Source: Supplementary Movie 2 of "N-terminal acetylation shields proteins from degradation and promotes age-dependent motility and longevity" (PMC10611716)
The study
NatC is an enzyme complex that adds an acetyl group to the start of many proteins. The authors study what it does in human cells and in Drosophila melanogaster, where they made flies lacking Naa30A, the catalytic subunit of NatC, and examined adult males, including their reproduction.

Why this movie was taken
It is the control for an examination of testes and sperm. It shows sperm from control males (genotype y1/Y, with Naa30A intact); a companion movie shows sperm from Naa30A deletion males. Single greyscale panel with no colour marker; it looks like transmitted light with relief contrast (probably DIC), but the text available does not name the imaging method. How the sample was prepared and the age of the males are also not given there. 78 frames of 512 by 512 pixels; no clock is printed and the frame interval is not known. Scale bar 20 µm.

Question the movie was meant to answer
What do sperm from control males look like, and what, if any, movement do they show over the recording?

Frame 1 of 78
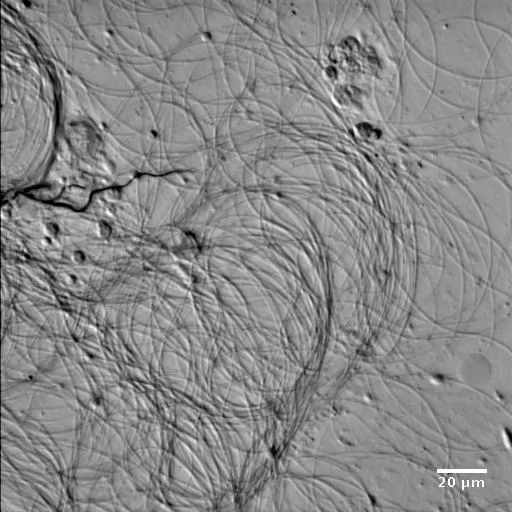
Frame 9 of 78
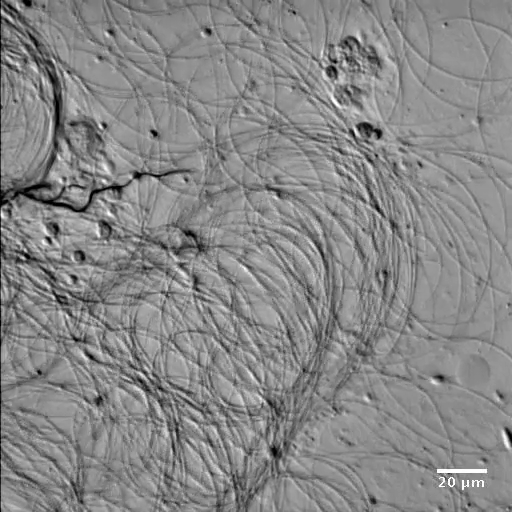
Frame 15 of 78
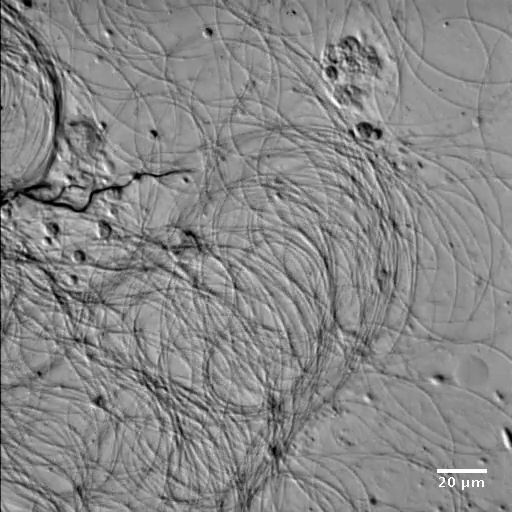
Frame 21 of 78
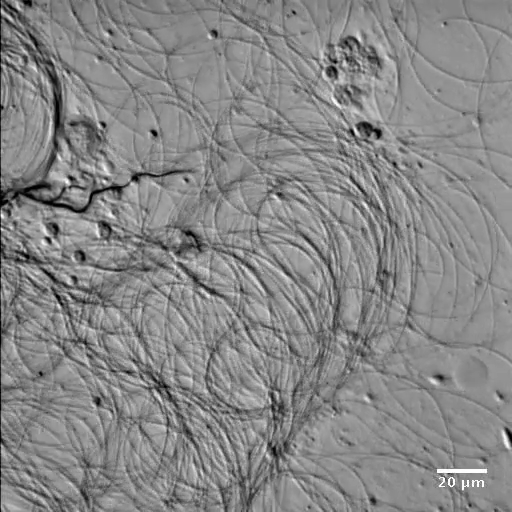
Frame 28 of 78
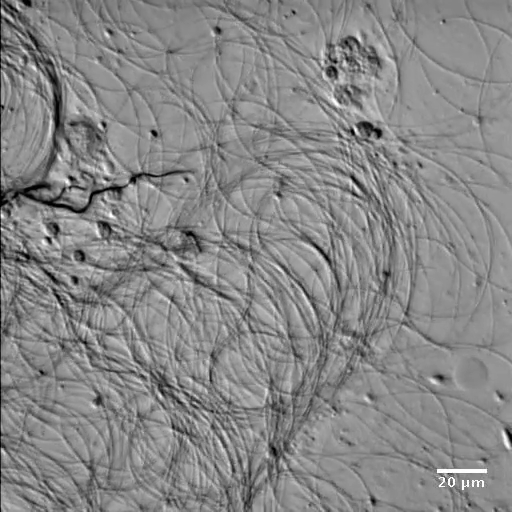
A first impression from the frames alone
Crowded control sperm show one steady advance of their curves toward the knots. Seen: curves along the lower border move away from the tissue mass and toward the knots in every interval, at about 0.2 to 0.4 µm per frame and about 20 µm in all (measured in the notes), while the lower knot and most bodies stay fixed. Known: sperm about 1.8 mm long that are nearly all tail could slide lengthwise along a curved bundle, or pass bends along it, and look much the same. Inference: many tails share a direction, as if locally polarised or organised by their neighbours. If the tails really glide, this is collective transport in a tangle rather than beating on the spot. An under-sampled fast beat could mimic a slow advance, but a shared, steady drift across many tails would then need nearly matched frequencies.

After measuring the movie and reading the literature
Tangled fly sperm curves drift steadily one way
In one film of control fly sperm, most tail curves across a patch about 100 µm wide sweep the same way throughout and stop near a fixed crossing, but the film cannot show whether the tails themselves travel or only bends and loops pass along them.

What decides between moving tails and moving shapes, a mark on a tail and a known frame interval, is not in this film, and the indirect tests disagree. The observation itself is sound.

Fly sperm are almost all tail, and here many tails form a tangle beside a tissue mass. In the border strand and in the mass below it, average motion points toward the knot in 77 of 77 frame intervals each, at about 0.19 and 0.24 µm per frame. Counting single tracks, 106 move right, 10 left and 8 slowly in the mass, and 67, 11 and 9 in the strand; a mirrored film reverses the count. A static cell and the lower knot hardly move. A synthetic shift is recovered, and the drift grows over longer frame gaps. Noise, stage drift and compression do not explain it.

Two details of the first reading change. The drift is wider than the lower border, covering the swirl interior and inner arcs, though not the sparse right side. And the curves sweep sideways, which sliding along a fixed path alone cannot give.

The cause is open. Motion dies out beside the knot, and dark cover there did not rise as much as simple piling up would predict, which favours bends or loops passing through partly anchored tails. One small dot stays still while curves move past. Against this, 9 of 15 compact features in the fast field travel with the curves and only 3 stay; they may be crossings rather than debris. Upstream contrast and crossing counts fall and near-knot contrast rises for a time, as transport would predict. I put bends or loops at about 45%, transported tails at 30%, passive flow at 20% and aliasing at 5%.

The deletion film shows weaker drifting patches with more reversals. With one field per genotype, nothing follows about Naa30A.

The paper states only that sperm mobility was examined and no abnormality seen; Fig. 6 and Supplementary Fig. 13 plot no sperm motion. The nearest paper I read in part, on WDY, describes tails that beat while heads stay still in the seminal vesicle. What is left as new is a measured one-way drift in one tangle, a modest new case of known sperm motion; searches found no direct match. High-speed imaging of marked tails would settle it.

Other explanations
(a) Collective transport: tails or loops fed out of the tissue mass as material, about 30%. For: 9 of 15 compact features follow, e.g. (130,298) and (150,309); upstream thinning; one larger body moves 14 px. Against: no clear accumulation at the knot.
(b) Passive flow or spreading of the preparation, about 20%. For: shared direction from a tissue mass; the same followers. Against: static cell, knot and 3 of 15 features inside the moving field, 9 to 14% of moving tracks run the other way, sparse right side shows no shared drift (9 right, 13 left). Static bodies may be glass-bound, so not excluded.
(c) Aliased fast beat, about 5%. Published fastest control beats average 12.3 Hz and this frame interval is unknown. Against: irregular curves traceable frame to frame, displacement grows over strides 1 to 4; a shared drift would need matched frequencies.
(d) Stage drift or codec: excluded for the main effect.

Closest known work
PMC9915733 (WDY; passages read) is nearest. Same: D. melanogaster tails from torn seminal vesicles beat; heads generally stop in the vesicle while tails beat, so beating need not mean swimming. Differs: no shared slow drift of curves in the passages read.
PMC3098850 (passages read): tail-first swimming in females; beat frequency around released sperm masses at 50 Hz. Differs: single tails and heads, not collective drift.
PMC5908526 (passages read): simulated free swimmers form aligned clusters or turbulence-like states, and it mentions swirling in ram sperm. Differs: short free swimmers, not a tangle of very long tails.
PMC7802972 (passages read): fly sperm motility mutants; nothing on collective motion there.
Searches for collective flow of fly sperm gave no direct match. Left as new: only the measured one-way majority drift in one field.

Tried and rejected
My earlier claim that small bodies beside the curves mostly stay put is withdrawn: in the fast field 9 of 15 compact features follow and only 3 stay. The no-accumulation argument is weakened by contrast and crossing-count changes in the opposite sense. Template tracking jumped between objects: the 32 px move at (63,385) is false, and the (74,478) track sits at a crossing. Crossing counts saturate in the overlay control, 6.5 with doubled curves, so they are weak evidence either way. Tangential optical flow does not prove sliding. Residual velocity spectrum showed no sharp beat peak, uninformative without a frame rate. No genotype difference claimed.

